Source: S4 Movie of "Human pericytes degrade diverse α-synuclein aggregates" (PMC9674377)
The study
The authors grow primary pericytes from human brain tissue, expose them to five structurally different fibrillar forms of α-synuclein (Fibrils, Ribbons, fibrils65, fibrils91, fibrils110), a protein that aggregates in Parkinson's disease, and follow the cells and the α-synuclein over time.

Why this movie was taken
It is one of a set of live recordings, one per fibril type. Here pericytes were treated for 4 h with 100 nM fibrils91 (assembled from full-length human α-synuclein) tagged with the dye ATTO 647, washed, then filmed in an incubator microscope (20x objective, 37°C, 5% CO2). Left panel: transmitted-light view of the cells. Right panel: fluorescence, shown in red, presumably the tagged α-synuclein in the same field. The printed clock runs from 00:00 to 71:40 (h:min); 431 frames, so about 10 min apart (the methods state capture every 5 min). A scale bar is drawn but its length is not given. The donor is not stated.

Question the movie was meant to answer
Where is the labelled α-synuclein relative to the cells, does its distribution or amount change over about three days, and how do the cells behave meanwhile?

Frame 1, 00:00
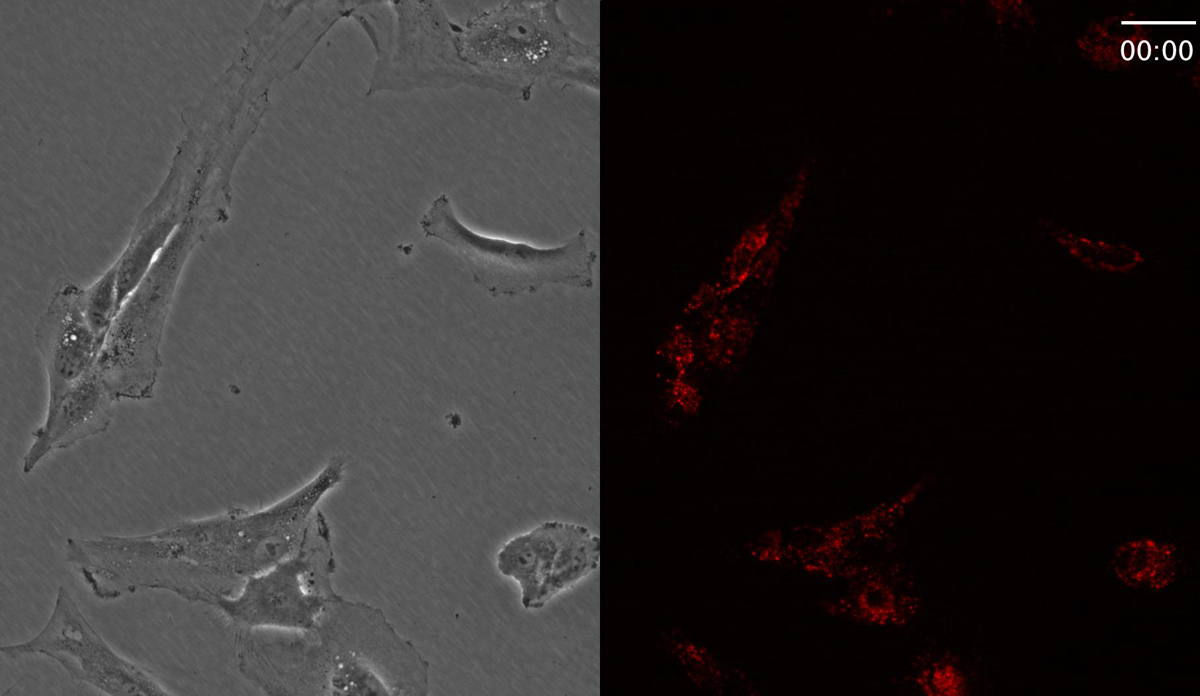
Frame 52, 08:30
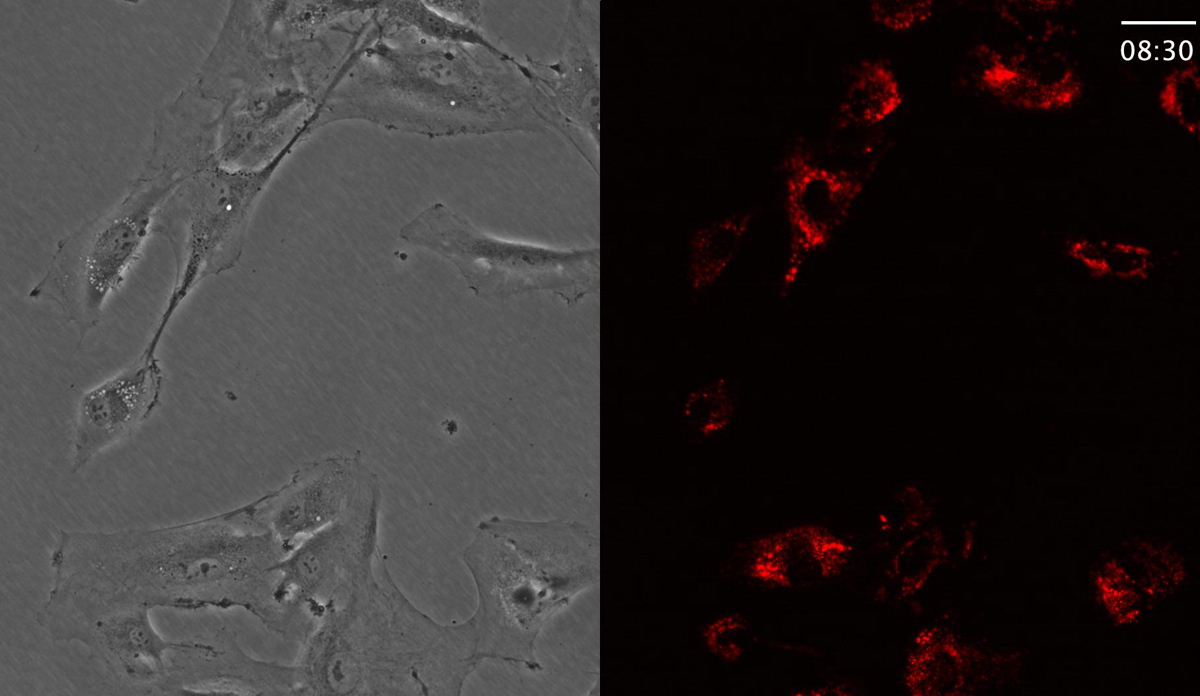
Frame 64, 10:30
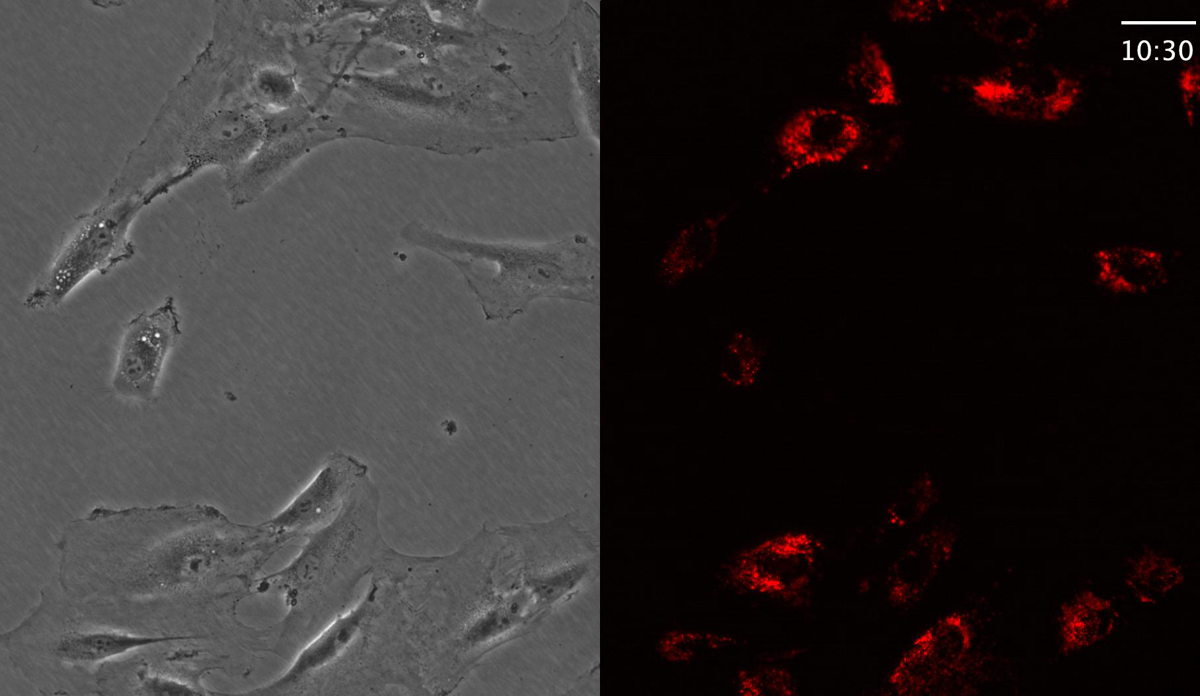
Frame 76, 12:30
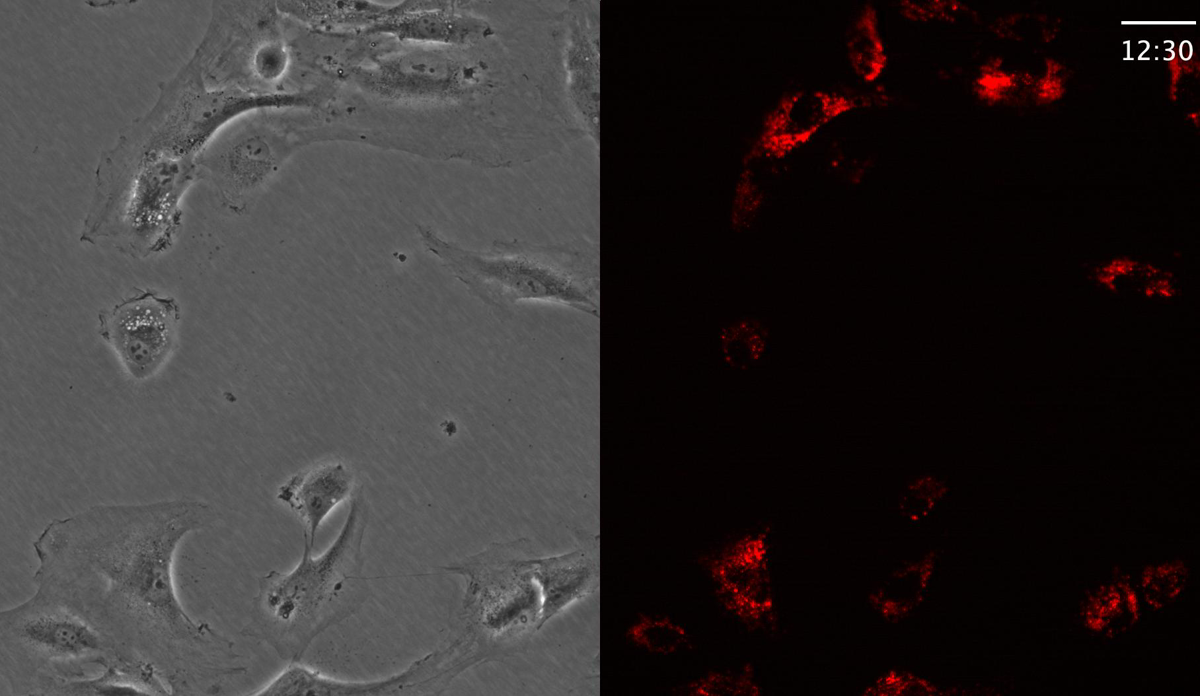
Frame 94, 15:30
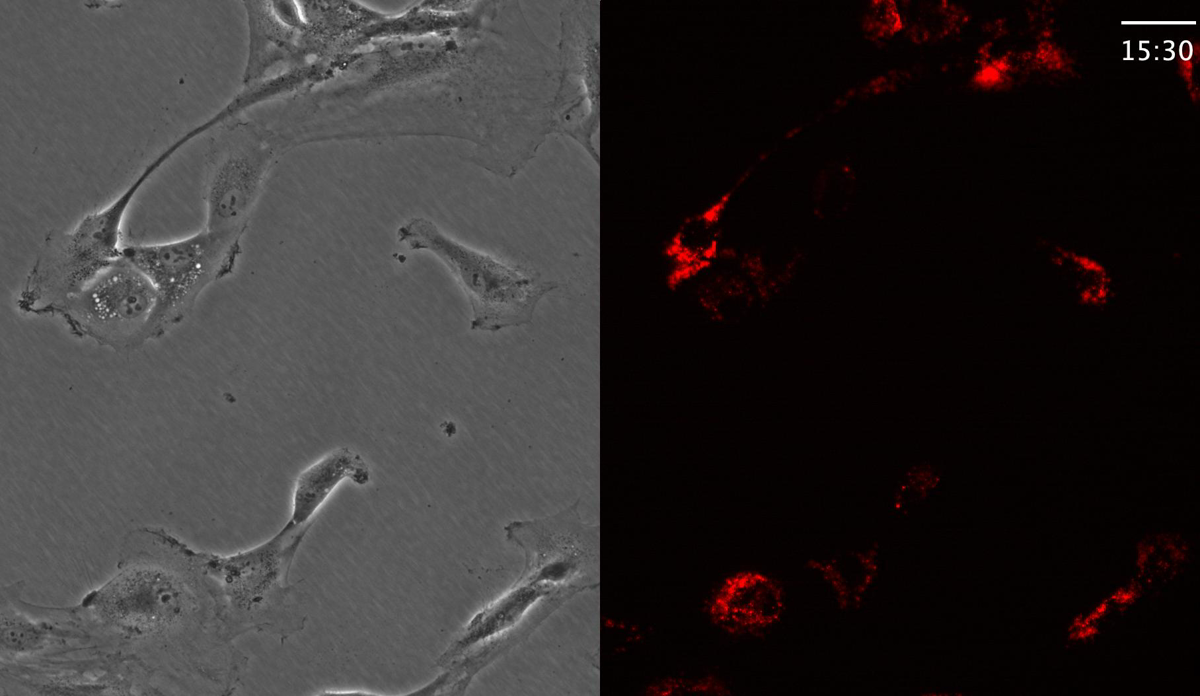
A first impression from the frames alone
Cell-associated fibrils91 signal about doubles during the first hours after the wash. The notes record that summed label roughly doubles by about 08:00-09:30, both across the field and in one isolated cell, although no fibrils are being added. Packing of puncta cannot raise a summed signal. Inference: the options are dye unquenching as fibrils fragment, change of pH environment, late capture of fibrils left on the dish or membrane, or focus drift. If it is unquenching, the rise would itself report early fibril processing, and later steady intensity could hide degradation behind continuing unquenching.

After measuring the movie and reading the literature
One cell's fibril glow doubles after washing
After dye-labelled α-synuclein fibrils were washed off, the signal in one isolated human brain pericyte, and probably a second, roughly doubled within hours while a dimmer cell in the same field slowly faded; whether cells gathered leftover fibrils, fibrils inside them became brighter, or the microscope contributed early on was not tested.

What could not be tested comes first. Nothing here separates new label arriving from old label brightening, and S4 has no fluorescent fiducial. The dim control cell is not measured cleanly before 01:50, so the fastest part of the rise has no in-field check against lamp changes.

What is seen: in S4, one isolated pericyte cleanly doubles its total label, 55.9k to about 121k counts by 10:00. A second, at lower right, gains 1.9-fold by 04:40, but its area grows, its label per pixel is nearly flat, it touches the frame edge and may include another cell. A third, dim cell does not rise: 62-66k, then 52k, later 35k. A fourth, followed only from 05:20, also falls. The whole field gains 2.14-fold, part of it from cells moving in. So the first reader's two numbers hold, but not as a property of every cell.

From 01:50 to about 08:00 the dim cell loses about 15% while the crescent cell gains about 45%, which rules out a uniform gain change for that period. Bright-field focus is steady during the first 1.5-fold rise and the puncta do not sharpen, though focus and signal step together at about 04:40. Hidden diffuse membrane label is far too small to account for the gain.

In the other movies, 4 of 4 S1 cells rise 1.9-2.6-fold, but with clipped black and improving focus. S2 is suggestive, with one usable track. The S3 field stays flat. S5 rises through clumps entering or gathered, and S6 from nearly unlabelled cells. One dish per type supports no claim about fibril type.

Cause, inferred: continued uptake of leftovers is favoured at about 45%. S5 and S6 show that label outside cells, or a looser protocol than captioned, is possible, and PMC7837481 documents fibrils resisting washing. Against it, S4 shows no leftover objects and its background rises rather than falls. Brightening inside cells is about 25%: labelling was dense, and the paper's fibrils91 antibody counts do not rise over 0-5 h. Against it, two cells fade. Focus, lamp and packing share most of the rest.

The paper does not report or plot this in the text passages and Figs 1, 3 and 4 that I opened; Figs 2, 5, 6 and S1 Fig were not opened. What remains new is a post-wash time course in a few cells, useful mainly as a warning: ATTO intensity in this movie should not be read as amount of α-synuclein during the first nine hours.

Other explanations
(1) Brightening of fibrils already inside (unquenching or new environment), about 25%, inferred. FOR: two dye equivalents per protein make crowding plausible; fibrils91 antibody counts do not rise; cleaved bands exist at 4 h. AGAINST: dim and mid cells fade; S3 field is flat; the lower-right cell's label per pixel is nearly flat; no quenching measurement exists for these fibrils.
(2) Focus drift or cell shape, about 15%. FOR: in S1 sharpness rises 33 -> 58 in 2 h with signal; in S4 a joint step at f27-31. AGAINST in S4: sharpness flat through the first 1.5x; unmasked box gives the same gain; puncta do not sharpen. Fluorescence focus could not be checked.
(3) Lamp, gain or display change, about 10%. FOR: background rises early; S4 has no fiducial; the dim cell is not measured before f12, so the fastest part of the rise (crescent about 1.35x by then) lacks an in-field control. AGAINST: from f12 to f48 the dim cell falls about 15% while the crescent cell gains about 45%; S3 field is flat; of five S5 clump tracks at 1 h, four are 0.93-1.04 and one is 1.53, though in another dish.
(4) Packing of hidden diffuse label, about 3%. AGAINST: label over unlabelled cell area is 12k counts against a field gain of about 1M, and about 1k near the crescent cell against its 65k gain, limited by video compression.
Remainder about 2%: other.

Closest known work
Nearest opened: PMC7837481 (passages): fibrils stick to cell surfaces, signal before surface quenching is about 1.9x the signal after it, and fibrils left on the surface may keep entering. Same: incomplete removal makes label after washing ambiguous. Differs: Neuro2A, GFP-fibrils, no rise of total signal per living cell after a wash. What is left as new is only the post-wash time course in a few pericytes, cause unknown.
PMC5566500 (opened by passages): pH-sensitive probe for internalisation; fibril puncta coalesce and enlarge from 4 to 24 h. Differs: fixed cells for that result, no total intensity.
PMC12758206 (opened by passages): rapid fibril degradation in glia, truncation in neurons. No brightening in the passages read.
Not opened, abstracts only: PMC7895399, self-quenching of crowded dyes; PMC8510433, dye interactions to follow capsid disassembly.
Seven searches gave no report of a post-wash rise of ATTO-fibril signal; these match titles and abstracts only.

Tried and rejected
Raw red sum: diluted by background pedestal. Bright-field dish speck as focus marker: finder jumped between specks. Bottom and upper-left groups after merging or splitting. Mid cell: merged gaps. S3 spot tracks: four short ones, ratios 0.92, 1.27, 1.3 and one lost at 0.15. S3 cell tracks jumped to the bright cluster; three of four S2 tracks jumped or merged. S5 clump tracks: n = 5 at 1 h, n = 3 at 4 h, n = 1 at 8 h, one merged at 2 h. Rejected as full causes in S4: hidden diffuse pool, and uniform gain change after f12. Not possible here: acid or trypsin wash, endocytosis block, in vitro brightness of digested fibrils, raw z-stacks.

